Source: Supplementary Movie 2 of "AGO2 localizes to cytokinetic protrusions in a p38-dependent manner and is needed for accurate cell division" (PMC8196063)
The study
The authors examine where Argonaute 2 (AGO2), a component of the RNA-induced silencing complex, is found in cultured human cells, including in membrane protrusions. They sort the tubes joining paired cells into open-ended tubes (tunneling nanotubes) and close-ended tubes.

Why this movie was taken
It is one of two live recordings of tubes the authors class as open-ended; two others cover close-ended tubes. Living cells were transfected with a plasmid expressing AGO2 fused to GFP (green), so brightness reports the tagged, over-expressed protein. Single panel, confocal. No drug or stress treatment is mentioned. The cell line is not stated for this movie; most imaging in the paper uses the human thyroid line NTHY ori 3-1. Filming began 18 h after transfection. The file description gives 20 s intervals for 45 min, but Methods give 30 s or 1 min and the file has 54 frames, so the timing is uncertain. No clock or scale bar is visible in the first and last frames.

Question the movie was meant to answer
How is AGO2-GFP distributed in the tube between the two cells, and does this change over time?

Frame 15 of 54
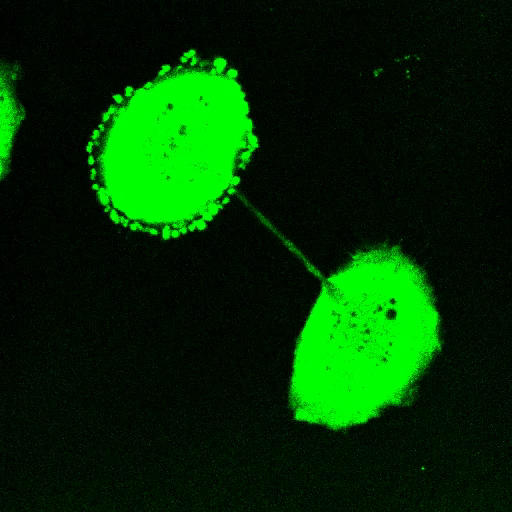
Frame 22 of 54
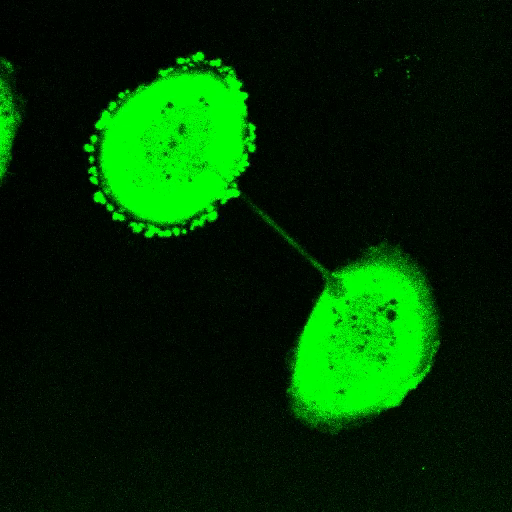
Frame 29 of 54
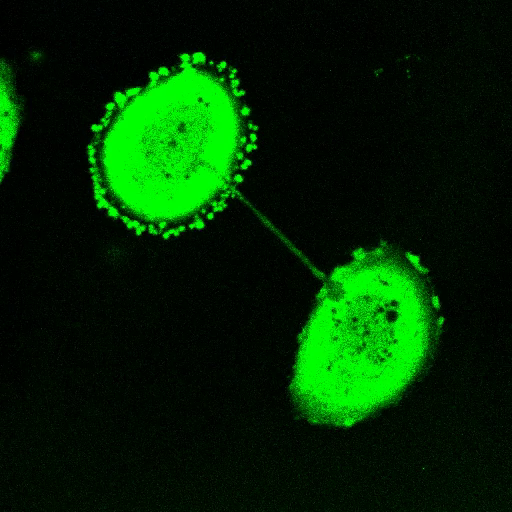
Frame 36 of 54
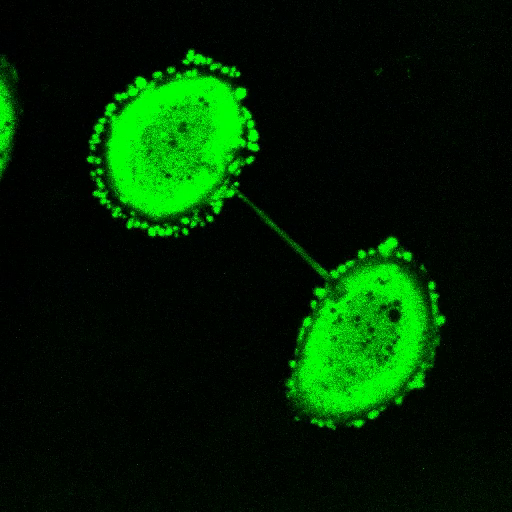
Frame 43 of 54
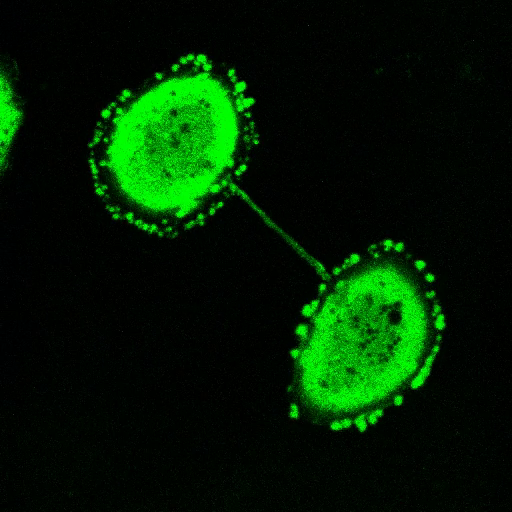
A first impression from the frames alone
AGO2-poor tracks inside both cells could be tube ends lying in grooves or pushed into the cells. Seen: a dim line continues the tube's course into the upper cell (faint from about frame 17, clear by frames 25-34) and almost reaches the dim central oval. A rounded dim patch sits at the lower root, clearest near frames 28-34. Both fade later. Inference: a tube carrying less AGO2 than the cell body, lying under it, over it in a groove, or in a membrane invagination, would look like a dim track inside a brighter cell. A simple opening into cytoplasm need not make such a track. Established: some reported nanotubes push a closed tip into the neighbour (PMC4911916 is not the source; PMC6341166, cited in the notes, is). This bears on the open-ended class but does not settle it; a cytoskeletal bundle excluding AGO2 is an alternative.

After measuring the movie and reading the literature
Cell-joining tube continues as dim track inside cells
In one filmed pair of human cells, a dim line about as wide as the tube joining them runs on into one cell and a dim round patch sits at the tube's root in the other; whether these are tube ends lying in grooves or pockets could not be tested with one colour in one plane.

First the limit: nothing in this film marks membrane, DNA or actin, and there is one focal plane. So the cause of the dim features is untested, and the count is one tube in one pair.

Two cells full of AGO2-GFP are joined by a thin, much dimmer tube. If it simply opened into each cell, its course should vanish at the edge. It does not. In the upper cell a dim line continues along the tube's course and meets the dim central oval. It is 4-9 pixels wide; the tube is about 5. In a shell 12-18 pixels inside the body, the tube's bearing holds the deepest dip in 24 of 24 frames from 15 to 38. Frames 27-38 hold at three thresholds; frames 15-26 weaken at the lowest, 3 of 12. At the lower root a wedge rounds into a patch about 20 pixels wide, falling to 0.39 of cytoplasm brightness at frame 34.

The first reader's timing needs correction. In frame 1, 80% of cell pixels are clipped, so the line could not have shown early. The inner upper track lasts to the end; only the lower patch loses contrast, after about frame 42.

The favoured reading, at about 45%, is that the tube lies under, over or in a groove or pocket of each cell and displaces bright cytoplasm. Late frames with a blunt tip beside the body fit this, but thin or out-of-plane tube would look similar. Several results count against it. The patch is four times wider than the tube and matches its brightness in only 12 of 30 frames. Movie 1, the other open-ended pair, shows a furrow by eye, but the tube bearing wins in only 5 of 10 windows. Movie 3 gives 0 of 9 at each root, though heavily clipped; Movie 4 is edge-filtered.

Rivals remain. The lower patch could be a vacuole. The line could be a nuclear spur or chromatin bridge, since AGO2-GFP cells here form both micronuclei and bridges, but the patch is darker than the oval in 28 of 30 frames. Microtubules should be AGO2-rich by the paper's own data; actin need not be.

The paper cites the movie only for AGO2 motility; its rendering hides the roots. An inserted, apparently closed nanotube is known from electron microscopy (PMC6341166). What is left as new is the live look of dim features at both roots of one tube. It does not decide open or closed. A membrane dye, DNA stain and z-stack would.

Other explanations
1. Vacuole or thin cytoplasm at the lower root plus a separate fold above, about 20%: the lower cell has many dark vacuoles, Movie 1 has one by its root, and the patch is unlike the tube in width and often in brightness. Against: patch touches the tube mouth; the upper line is collinear and unique around its shell. 
2. Nuclear spur, chromatin bridge, nuclear lobe or micronucleus, about 15%: the line meets the oval; the paper shows micronuclei, nuclear blebs and cytokinetic chromosome bridges in AGO2-GFP HCT116 cells; nuclear lobes are AGO2-poor in Movie 1. Against: patch darker than the oval in 28 of 30 frames, though a micronucleus need not match; contrast vanishes within about ten frames. No DNA stain. 
3. Cytoskeletal bundle excluding AGO2, about 15%: Fig. 9h shows a microtubule root splaying into a cell. Against for microtubules: AGO2 overlaps alpha-tubulin in bridges (Table S1 Pearson 0.77; Fig. 4). Actin is not excluded: AGO2 and phalloidin separate in Fig. 4d (Pearson 0.153), so an actin bundle could look dim. It does not explain a round patch. 
4. Display or noise alone, under 5%: clipping explains onset, not a fixed structure in 24 of 24 frames.

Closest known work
Nearest: PMC6341166 (opened), FIB-SEM of neuronal nanotubes; one of a pair was 'inserted inside the apposing cell' and appeared closed at its tip, others were open. Same: a tube continuing within the partner's outline. Differs: there membranes are resolved, tubes about 220 nm, neuronal line; here a live fluorescent deficit, tracks at both roots, no membrane evidence. Left as new: only the live appearance of paired AGO2-poor features at both roots of one tube. PMC13105407 (opened): review defining closed-ended tubes with apposed membranes; no live track found in passages read. PMC9806176 (opened): open and close-ended tubes can coexist in one culture; no dim track found. PMC11257967 and PMC7174938: search results only.

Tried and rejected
My earlier statement that the patch 'matches the tube' is narrowed: true in 12 of 30 frames. The Movie 1 repeat is downgraded to 5 of 10 windows. The lower-cell scan turns against the claim in frames 39-53 (0 of 5, 1 of 15, 6 of 15 by threshold), when the margin has receded past the patch. The upper scan fails in frames 2-14 (clipping). A first per-frame scan lost later frames because its seed fell in a hole; repaired in a check. Area segmentation of the patch leaked into background, so no growth rate is claimed. Focus drift from debris: undecided. Movie 1 upper root could not be segmented. Literature searches on dim tracks (32), insertion (25, 33) and bridge origin (26, 34) gave no closer case.

